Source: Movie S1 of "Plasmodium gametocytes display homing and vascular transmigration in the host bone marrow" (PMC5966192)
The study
The authors infect mice with the rodent malaria parasite Plasmodium berghei and use intravital microscopy, in living anaesthetised animals, to study where the parasite's different blood stages are found in bone marrow and other organs, and how they and the blood vessels behave.

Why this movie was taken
It is part of the assessment of the vessel barrier. It shows bone marrow of a Balb/c mouse infected with P. berghei ANKA expressing mCherry, and injected intravenously with 70-kDa FITC-dextran, a fluorescent tracer of the bloodstream, 24 hours after infection. Colour is a false-colour scale of fluorescence intensity: blue is low, green medium, red high; the authors use it to read vessel permeability. It is not a separate marker for parasites. Single panel. A dashed arrow on the first frame marks the direction of blood flow; white arrowheads are the authors' marks. The printed clock runs from 0.0 to 49.5 s, about 0.5 s per frame. A scale bar is drawn, but its length is not stated.

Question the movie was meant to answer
How is the injected dextran distributed in the bone marrow of an infected mouse, and does its intensity change over time, and where?

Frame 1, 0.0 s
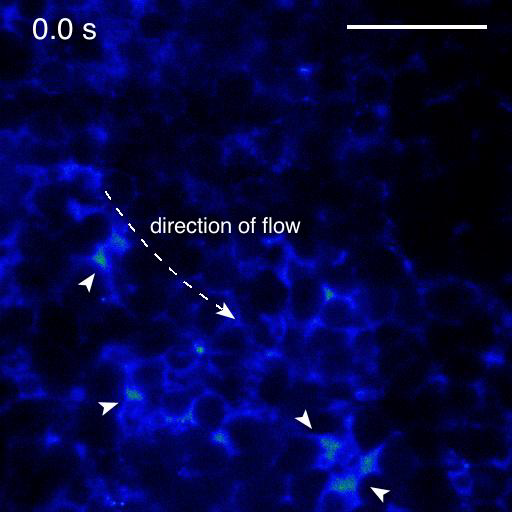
This is living marrow, in which densely packed blood-forming cells surround sinusoids, the wide, thin-walled vessels that drain it and let mature blood cells enter the circulation. The 70-kDa dextran, close to albumin in size, tests the sinusoid wall: a tight wall should hold it in the plasma, while a leaky one lets it pass into the fluid between marrow cells. From other work, 70-kDa dextran crosses marrow vessels easily even in healthy mice (PMC12625855), and marrow vessels differ in how leaky they are (PMC5598545). Intact cells largely exclude it over seconds, so they appear as dark, rounded bodies.

At clock zero, faint tracer already outlines many such cells in a honeycomb, which suggests that some dextran lies in the extracellular space, although autofluorescence may contribute. It is most concentrated in angular pockets where several cells meet, including those at the arrowheads, probably because more fluid collects there. The path of the flow arrow is no brighter than its surroundings and crosses dark cell bodies. Packed blood cells may leave little plasma there, tracer may be scarce in it, or the optical section may miss the lumen; one frame cannot decide. Nor can it show whether infection altered a barrier that leaks anyway; that needs an uninfected comparison. Parasites are not identified by this signal.

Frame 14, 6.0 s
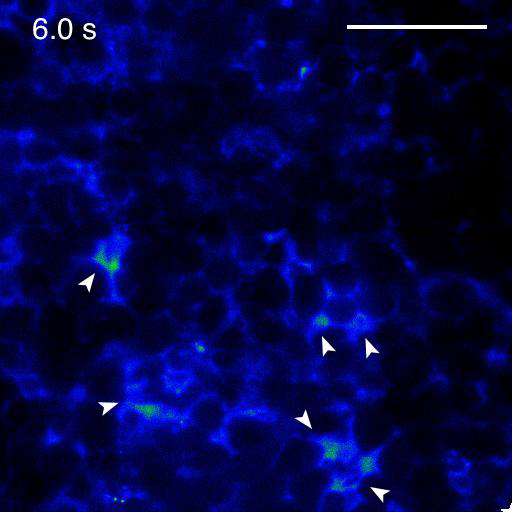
Dextran is being redistributed locally, not rising across the whole marrow. The pocket beside the upstream end of the flow path strengthens by about 2.5 s, peaks near 5 s and then partly fades. The lower-left pocket swells by 2.5 s, then stretches into a streak along neighbouring cells. Beside a large, stationary cell near the centre, a seam fills abruptly at 3.0 s, to about three times its starting signal, and is lost by the next frame. The lower-right cluster only fluctuates, while two newly marked spots gain tracer near a junction that has dimmed. Many surrounding outlines stay put, so a shift of the whole tissue is unlikely to explain this.

A seam that empties within half a second has probably been opened and closed by a passing or shifting cell; leakage would not reverse so fast. Elsewhere tracer may enter gaps from nearby plasma, through leaky sinusoid wall or slow side channels. The dark bodies along the drawn flow path hold almost the same arrangement throughout, so rapid traffic is not seen there; the arrow may follow a vessel lying partly outside the optical section. Part of the honeycomb could still be plasma between blood cells, and the slower rises could be changing delivery, so leakage is not yet proven.

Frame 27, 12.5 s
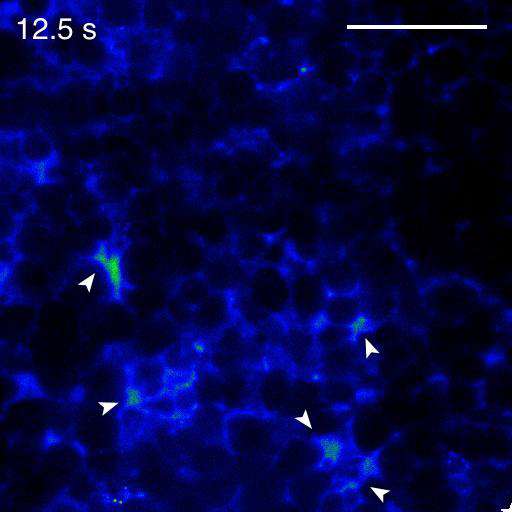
Fluid pockets between the cells are being reshaped, while the marrow as a whole gains no obvious tracer. In the lower-left region, the dextran streak lasts until about 7 s and fades by 8 s; by 9.5 s small dark cells occupy its place, with tracer only in thin seams around them and in a corner pocket. These cells probably moved in and pushed the fluid aside. The upstream pocket brightens again, lengthening into a wedge that is strongest at about 10.5 to 11.5 s, so its earlier peak was part of a fluctuation, not a single pulse of tracer. Of the paired spots, one dims as its neighbour brightens.

Dextran should even out across such short gaps within seconds, so a bright pocket may simply hold more fluid in the optical section, not more concentrated tracer. Steady leakage should instead build up and spread outward from a vessel; that is not visible here. Larger cells nearby barely move, suggesting that resident marrow surrounds these mobile spots.

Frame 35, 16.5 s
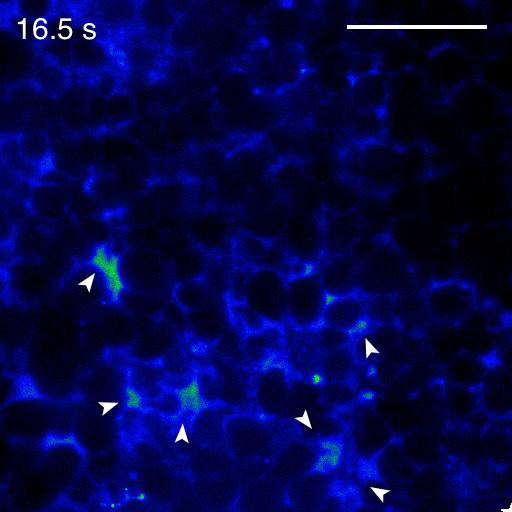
Cells now displace dextran-bearing fluid rapidly in the lower-left region, which behaves more like a space crossed by blood cells than a tissue gap slowly filling by leakage. Frame-to-frame change in its centre is three to four times that of the previous interval, so traffic seems to have begun here at about 13 to 14 s. By 14 s the seams widen and merge into a branched pool, fullest near 15 s. By 15.5 s dark bodies have broken it into a thin line, yet by 16.5 s a star-shaped pool is back. Cell-sized bodies replace one another within half a second, whereas B-lineage cells migrate through marrow at only about 4 µm per minute (PMC11466647). They are therefore probably carried or pushed by fluid, most likely in a small sinusoid, though this vessel wall is not marked.

The upstream wedge, in contrast, stays bright throughout, so it may be a steadier pool, trapped or continually resupplied. A compact spot near the centre strengthens by 14 s and is brightest around 16 s without spreading; it could be a tight gap or tracer held by a cell. The marrow overall gains little, with only a slight rise in typical signal beginning by 16.5 s.

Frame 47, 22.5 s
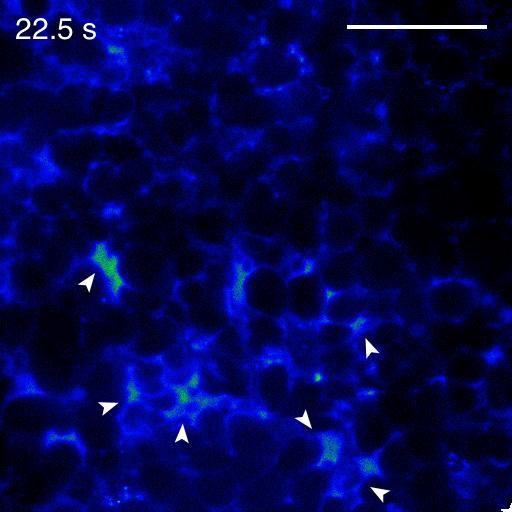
Small cells keep opening and closing fluid-filled gaps, and the space beside one of two large, stationary cells near the centre opens again after its single brief filling at 3 s. A thin seam there gains tracer at its lower end by 19.5 s, then at its upper end from about 21 s, and by 22.5 s has become an elongated pocket along that cell's flank. The large cell barely shifts, so smaller neighbours probably moved aside and let fluid in, perhaps within a narrow side channel; local leakage is also possible.

The lower-left pool shrinks at 17.0 and 19.0 s, refills to a peak at 19.5 s, breaks up within a second, then re-forms around a small dark cell and branches by 22.5 s. Filling that reverses this fast does not fit progressive leakage. The upstream wedge and compact central spot persist without spreading, which favours a stable pool and a confined or cell-held deposit.

Beneath these local swings, the wider marrow is now slightly brighter: its typical signal is roughly a tenth above that of the first 12 s. Tracer slowly entering tissue fluid would do this, but so would more tracer-bearing plasma or a small change in imaging depth.

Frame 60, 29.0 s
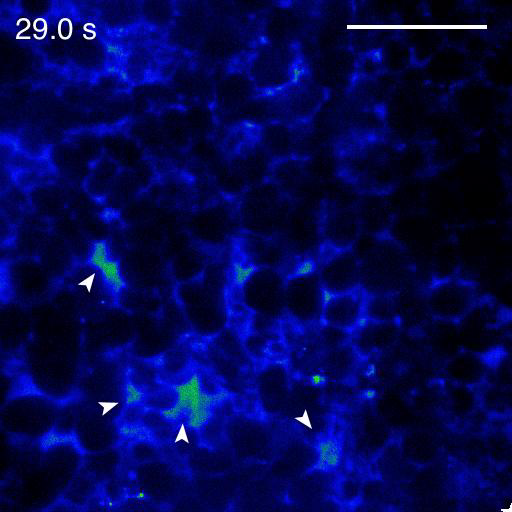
The lower-left fluid space is fuller than before, but cells still cross it. Its seams dim at 23.5 s and a star-shaped dextran pool with a side arm returns within a single frame, at 24.0 s. The pool is largest around 26.5 s, shrinks by 27.5 s, is split by a dark body at 28.5 s and is whole again at 29.0 s. So plasma probably fills the gap for longer between passing cells, as in a sinusoid with intermittent traffic, rather than the traffic having stopped. Its brightest part reaches about the level of the upstream wedge, as expected if both hold similar fluid.

The seam beside the large central cell shrinks to a corner pocket by 24.5 s, refills from 26.0 s and is still open at 29.0 s; the pocket beneath that cell fills only briefly, at 27.5 s. One of the lower-right pair fades by 26.5 s, and the spot marked since the start of the movie's first seconds, right of the central cells, is lost at 24.0 s. The compact spot remains confined, favouring a cell-held deposit.

Typical marrow signal keeps climbing, to about a fifth above its early level, so redistribution between gaps no longer accounts for everything. Slow extravasation is one candidate; plasma content and focus are others.

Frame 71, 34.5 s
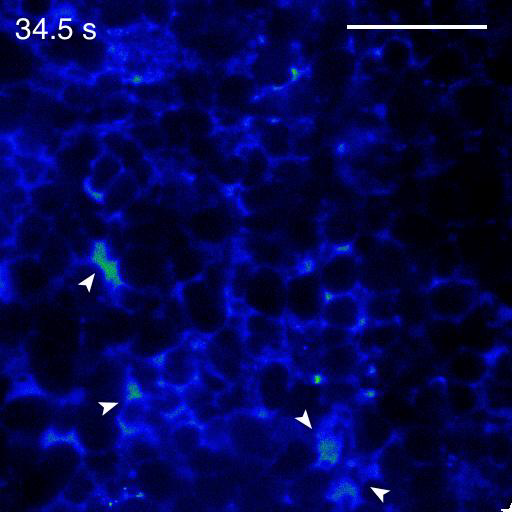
Cells fill the lower-left space and empty it of dextran. The pool breaks into corner pockets by 30.0 s, re-forms by 30.5 s, then arches around a dark body at 31.5 s. It branches again at 32.5 s, thins by 33.5 s, and by 34.5 s only dim seams remain between rounded cells. Dextran that had leaked and accumulated in fixed tissue gaps should not clear this quickly. Plasma displaced by passing blood cells fits better, although cells shifting in extravascular fluid cannot be excluded without a marked wall.

The pocket beside the large central cell also closes, between 30.5 and 31.5 s. Meanwhile, the lower-right site that had faded refills, peaking at 33.0 s and dimming by 34.5 s.

Upstream of the wedge a pocket behaves differently: tracer there rises gradually, to nearly twice its 29-s signal by 34.5 s, without being emptied. Such a slow, sustained gain is closer to what local accumulation by leakage would give, though a gradually widening gap could look the same. The wedge and compact spot hold steady. The marrow-wide signal pauses at about a fifth above its early level.

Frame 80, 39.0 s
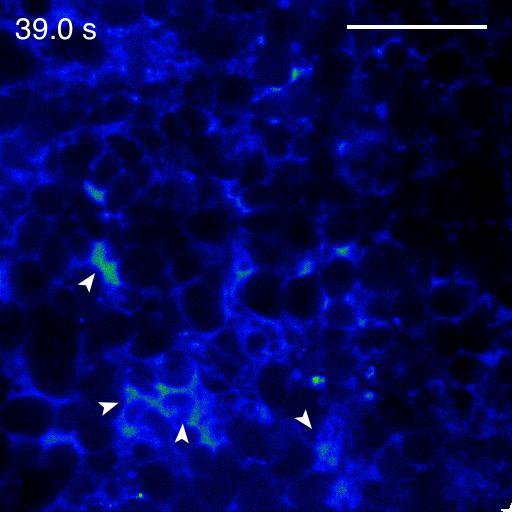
The lower-left fluid space refills and opens into a wider, connected network than before. Dextran stays in separate pockets until about 36.0 s. A streak beside neighbouring cells then strengthens by 36.5 s, and corner pockets on the opposite side brighten by 37.5 s. From 38.0 s, when the authors restore an arrowhead here, these spread around small dark cells, and they are joined by 38.5 s and still open at 39.0 s. Because separate pockets brighten before they connect, this looks more like cells parting along a shared channel than dextran spreading from one leak point. Local leakage into the same gaps remains possible.

The seam beside the large central cell also reopens at 38.5 to 39.0 s, and tracer now rings a small cell below it, so fluid is probably shifting there too. The lower-right pair dims. The pocket upstream of the wedge goes on gaining until about 38 s and then holds, again without reversing, while the wedge and compact spot persist.

Typical marrow signal rises again after 36.5 s, to nearly a third above its early level. Two processes therefore overlap: rapid exchange in a few gaps, and a slow, widespread gain that could include extravasation but could also reflect focus or plasma content.

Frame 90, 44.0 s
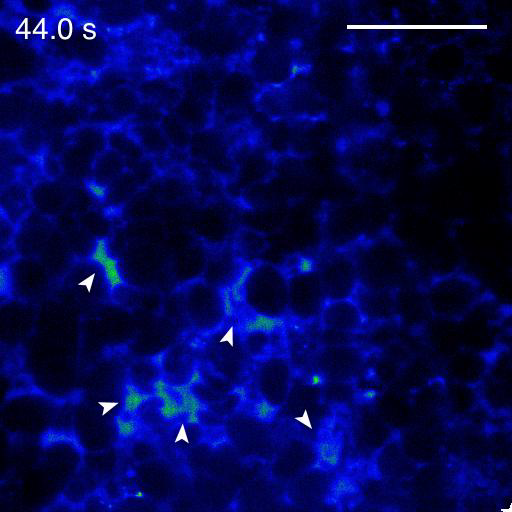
The space beside the large central cell now fills as well as the lower-left one, and the authors add an arrowhead there at 43.0 s. Tracer strengthens along that cell's flank from 39.5 to 40.0 s and by 43.0 s lies in two seams on either side of a thin dark strip, perhaps a flattened cell or a vessel wall seen edge-on. The pocket beneath the cell is less stable: it fills at 40.0 s, again at 41.5 to 42.0 s, is lost by 43.0 s, and returns at 44.0 s, its brightest so far. The flank seams hold their tracer once filled, which would suit local leakage or a gap left open; the pocket's repeated emptying fits fluid displaced by small cells better.

The lower-left network loses its connection by 40.0 s, and the cut-off pocket fades by about 42 s. The main pool shrinks around a dark body at 42.5 s, is full again at 43.5 s and is partly divided by small cells at 44.0 s. A gap nearer the centre, to the right of this pool, gains tracer, while a junction above the two large cells dims. The marrow-wide signal stops rising in this interval and slips slightly, remaining about a quarter above its early level.

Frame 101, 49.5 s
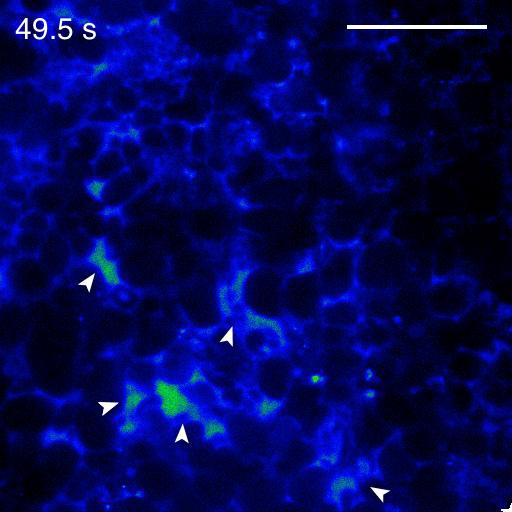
Dextran-bearing fluid is still being squeezed and regathered between cells, and the lower-left space ends at its fullest. Its pool compacts by 45.0 s, shrinks by 46.5 s, arches around a dark body at 47.5 s, then spreads widest at 49.0 s and stays bright at 49.5 s, joined to a pocket that had filled separately. It now slightly outshines the upstream wedge, but mainly because the wedge has slowly dimmed: the pool is no brighter at its peak than when it filled at 24 s. Repeated return to a similar ceiling suggests fluid of similar tracer content, not a growing deposit, though some leakage cannot be excluded.

Beneath the large central cell, tracer halves at 45.5 s, then returns and curves around a small neighbour, while the flank seams persist. Upstream of the wedge, tracer stays high and new pockets appear above it by 46 s. At lower right, where the arrowhead moves, one site dims as the other gains.

Over 49.5 s, typical marrow signal rises by about a third, from roughly 14 s onward, with gains over most of the field but losses at some sites. Slow extravasation fits, but so could more tracer-bearing plasma or a slight focus change. Attributing it to infection would need uninfected marrow and a marked vessel wall.

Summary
Marrow sinusoids carry blood cells past densely packed blood-forming cells. Intact cells largely exclude 70-kDa dextran, so the tracer outlines them and collects where gaps widen. At 0.0 s it formed a faint honeycomb, with stronger pockets beside the flow path and at lower right. Two kinds of change then overlapped. A few gaps filled and emptied within half a second to a few seconds as small dark cells replaced one another: the lower-left space from about 13 s (full near 15 s, fuller but still interrupted from 24 to 29 s, dim by 34.5 s, networked at 38.5–39 s, fullest at 49–49.5 s), and the flank of a large, nearly stationary central cell (a single filling at 3.0 s, open from about 21 s, closed by 31.5 s, lasting seams from 40 s). Other sites changed slowly: a pocket upstream of the wedge rose over about 15 s and stayed bright, and typical signal across the marrow rose from about 14 s. The rapid changes are probably plasma displaced by cells carried in flow, since marrow B-lineage cells migrate at only about 4 µm per minute (PMC11466647).

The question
Dextran is patchy: thin seams surround many cells, and bright pools occupy a few gaps. Its intensity does increase over time. Typical signal is flat for about 14 s, then climbs in steps to about a third above its early level at 49.5 s, with gains over about three-quarters of the field, clearest in the upstream marrow and beside the large central cell. Losses occur at some lower-right sites and at the spots right of the central cells, and the upstream wedge dims slowly after its early rise. The focal gains agree with the punctate accumulations the authors read as increased permeability. The movie alone supports that only partly: the brightest pools reverse too fast for leakage alone, and a slight focus change or more tracer-bearing plasma could contribute to the slow rise. Because 70-kDa dextran also leaks in healthy marrow (PMC12625855), an effect of infection needs uninfected marrow and a marked vessel wall.

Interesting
1. A compact central spot strengthens by 14–17 s, then stays bright and confined while nearby pools change. A macrophage or endothelial cell may have taken up dextran, or a tight gap may trap it. Low to moderate confidence; label both cell types and see whether the signal stays inside one after plasma tracer clears.

2. The drawn flow path stays dim and its dark bodies barely rearrange, whereas rapid cell exchange occurs at lower left, beneath the central cell, at lower right and in a strip upstream of the arrow. Blood may be moving through small channels there while the path shown holds packed cells or lies outside the section. The contrast is clear, its cause uncertain; label endothelium and red cells, and collect fast z-stacks.

3. Fast, reversible pools and slow, sustained gains coexist. The first may be plasma in channels with intermittent cell traffic, the second tracer entering tissue fluid. Moderate confidence in the behaviour, low in the anatomy; photobleach both kinds of site beside a labelled wall, since flow should refill one within a frame or two and leakage the other slowly.

